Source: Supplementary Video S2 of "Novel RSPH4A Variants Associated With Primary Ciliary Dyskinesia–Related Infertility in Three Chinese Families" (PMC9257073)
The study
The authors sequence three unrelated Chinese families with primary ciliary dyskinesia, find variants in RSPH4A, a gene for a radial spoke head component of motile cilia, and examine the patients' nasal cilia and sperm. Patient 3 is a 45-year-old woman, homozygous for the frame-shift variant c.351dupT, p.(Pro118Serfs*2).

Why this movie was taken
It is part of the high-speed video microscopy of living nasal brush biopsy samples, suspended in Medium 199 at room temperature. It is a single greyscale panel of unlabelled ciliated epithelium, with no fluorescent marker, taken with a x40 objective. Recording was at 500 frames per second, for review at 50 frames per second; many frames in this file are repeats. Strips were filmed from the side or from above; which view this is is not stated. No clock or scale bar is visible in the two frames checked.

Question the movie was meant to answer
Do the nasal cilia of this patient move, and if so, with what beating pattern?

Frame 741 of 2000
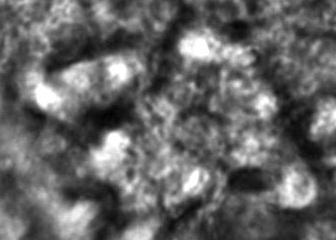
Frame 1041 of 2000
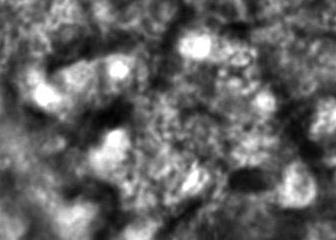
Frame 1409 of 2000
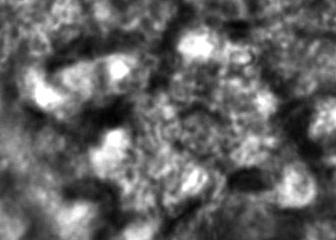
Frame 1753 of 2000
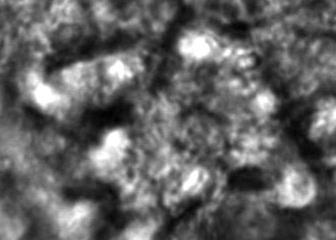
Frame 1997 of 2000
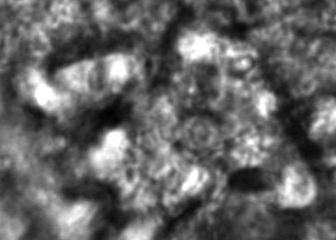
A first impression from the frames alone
The recovered motion waxes and wanes, possibly because two cell rhythms interfere. Seen: after recovery the kymograph excursions are not steady. By eye they are large around 1400-1480, lower or displaced around 1550-1700, large again around 1750-1830, and smaller toward the end. Inference: the notes give about 44-45 frames per round for central faces and about 50-51 for this side late in the movie. Two such rhythms would come back into step roughly every 340-420 frames, close to the spacing of the two strong episodes. The body may therefore be pushed by two groups of cilia that alternately help and oppose each other. With only about two episodes, this could be coincidence. The idea also gives the earlier fade a possible cause: two pushes in opposition rather than arrested cilia.

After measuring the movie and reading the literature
One body appears shaken by two cell rhythms
In the last third of one film, one small round body on a patient's nasal epithelium moves with two rhythms at once, like those of the slower cilia on its right and the faster cilia on its left, so its swing changes in size and direction; whether this also explains why it had nearly stopped earlier cannot be settled.

What is counted first: one body, in one movie, over about two slow cycles; 0 of 2 other movies repeat it, and only Video1 offers a comparable body. No intervention was possible, so cilia pushing the body is inferred.

The waxing and waning is real. The x swing is 6-7 px until about frame 850, about 1 px at 1000-1300, then recovers with minima near 1360, 1690 and 1960. The y swing is greatest when x is small, so the path turns as well as shrinks.

Two rhythms are present in the cells. After 1300 the left and central faces beat every 44-45 frames and the right face every 51. Both periods appear in the body's position and pixels, although edge trackers show only one. The right rhythm alone explains 63% of x and 21% of y; adding the central rhythm gives 87% and 80%. The two together predict total motion better than either alone in 3 of 3 left-out thirds, by 0.04-0.09. In x the extra peak is one-sided, unlike simple modulation; in y it is not clearly so. Fitted pushes lie along different axes, which would make the path turn.

Much remains against certainty. Random rhythms match the gain in 4.8% of trials. Amplitude follows the phase difference no better than random slow cycles do in 12-16%. The y prediction fails in the last third, and half-split forward prediction is no better than the right rhythm alone in x. A nearby granule also carries both periods on different axes, so optical mixing is possible, and Video1's blob varies in swing with one rhythm.

The extension to the earlier fade is not supported but not excluded. With fixed gains it fails: amplitude was flat through more than a full phase cycle in 49-901, and late gains predict over 4 px where 1-2 px was seen. With refitted gains, a two-rhythm fit reaches 0.98 in x over 649-1089 (random 1.2%), yet this is the best of five windows and covers less than half a phase cycle; over 409-1301 random rhythms match it in 14%. General arrest is excluded, as both groups kept beating.

The paper reports rotational beating and mean frequency; its four figures show nothing on this. Frequency patches are known in zebrafish and occur in Video3, so no link to RSPH4A is claimed. A body moved by two patches is an expected consequence: a modest new case.

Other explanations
1. One driver (right cells) with changing grip, tilt or position: about 0.25. For: Video1's blob varies in swing with one rhythm; gains fitted to the body change through the movie. Against: one-sided extra peak in x, on the neighbours' period; but y is not one-sided.
2. Optical mixing (44-frame cilia over or under the body pull the tracker): about 0.1. For: of 3 other tracked granules, none has both periods on one axis as clearly as the body, but the one below the body reads 45.1 in x and 52.1 + 42.3 in y. Against: rim motion of several px in y is visible in kymographs.
3. Third group, lower right (47.6): in-sample with all three x 0.91, y 0.95, but held-out mixed (x 0.27, y 0.39; reverse x -2.23, y 0.33). In place of central it does poorly (x 0.39-0.40).
4. Opposed pushes caused the earlier fade: not supported overall, not excluded. Against: x amplitude stayed flat (SD/mean 0.07) in 49-901 while the phase difference passed through more than a cycle; late-window gains predict 4.6 and 4.2 px where 2.0 and 1.3 were seen. For: with gains refitted, central + right gives x R2 0.85 over 409-1301 (right alone 0.64), but random rhythms match it in 14%; over 649-1089 it gives 0.98 (right alone 0.72), random 1.2%, less than half a phase cycle and the best of five windows tried. Opposition therefore needs gains that change with time.
5. General ciliary arrest: rejected; both groups kept beating.

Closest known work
Nearest opened: PMC9940908 (passages), zebrafish nose and brain. Same: beat frequency differs between local patches that match individual cells, limiting synchrony to local domains. Differs: no body driven by two patches in the passages read. Left as new: one body on a border carrying both neighbours' periods, in one RSPH4A patient movie.
PMC11011699 (opened passages): RSPH4A founder-variant patients, rotational beat from above, fields with debris excluded. Same gene and method; no two-rhythm analysis in the passages read.
Search openings only: PMC5510807 (micro-beads over nasal cilia), PMC7616087 (cilia bundles in Xenopus).

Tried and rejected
- One constant-phase rule for the whole movie: rejected.
- Opposition as cause of the fade: first rejected, now downgraded to not supported after refitting gains.
- Early-half transfer of the late fit: x 0.43 (right alone 0.64), y -3.75.
- Edge and dark-centroid trackers: weak or single-rhythm.
- First pixel-spectrum script ran out of memory; rerun coarser.
- Literature: 7 searches; none of the titles or openings described a two-frequency driven body.

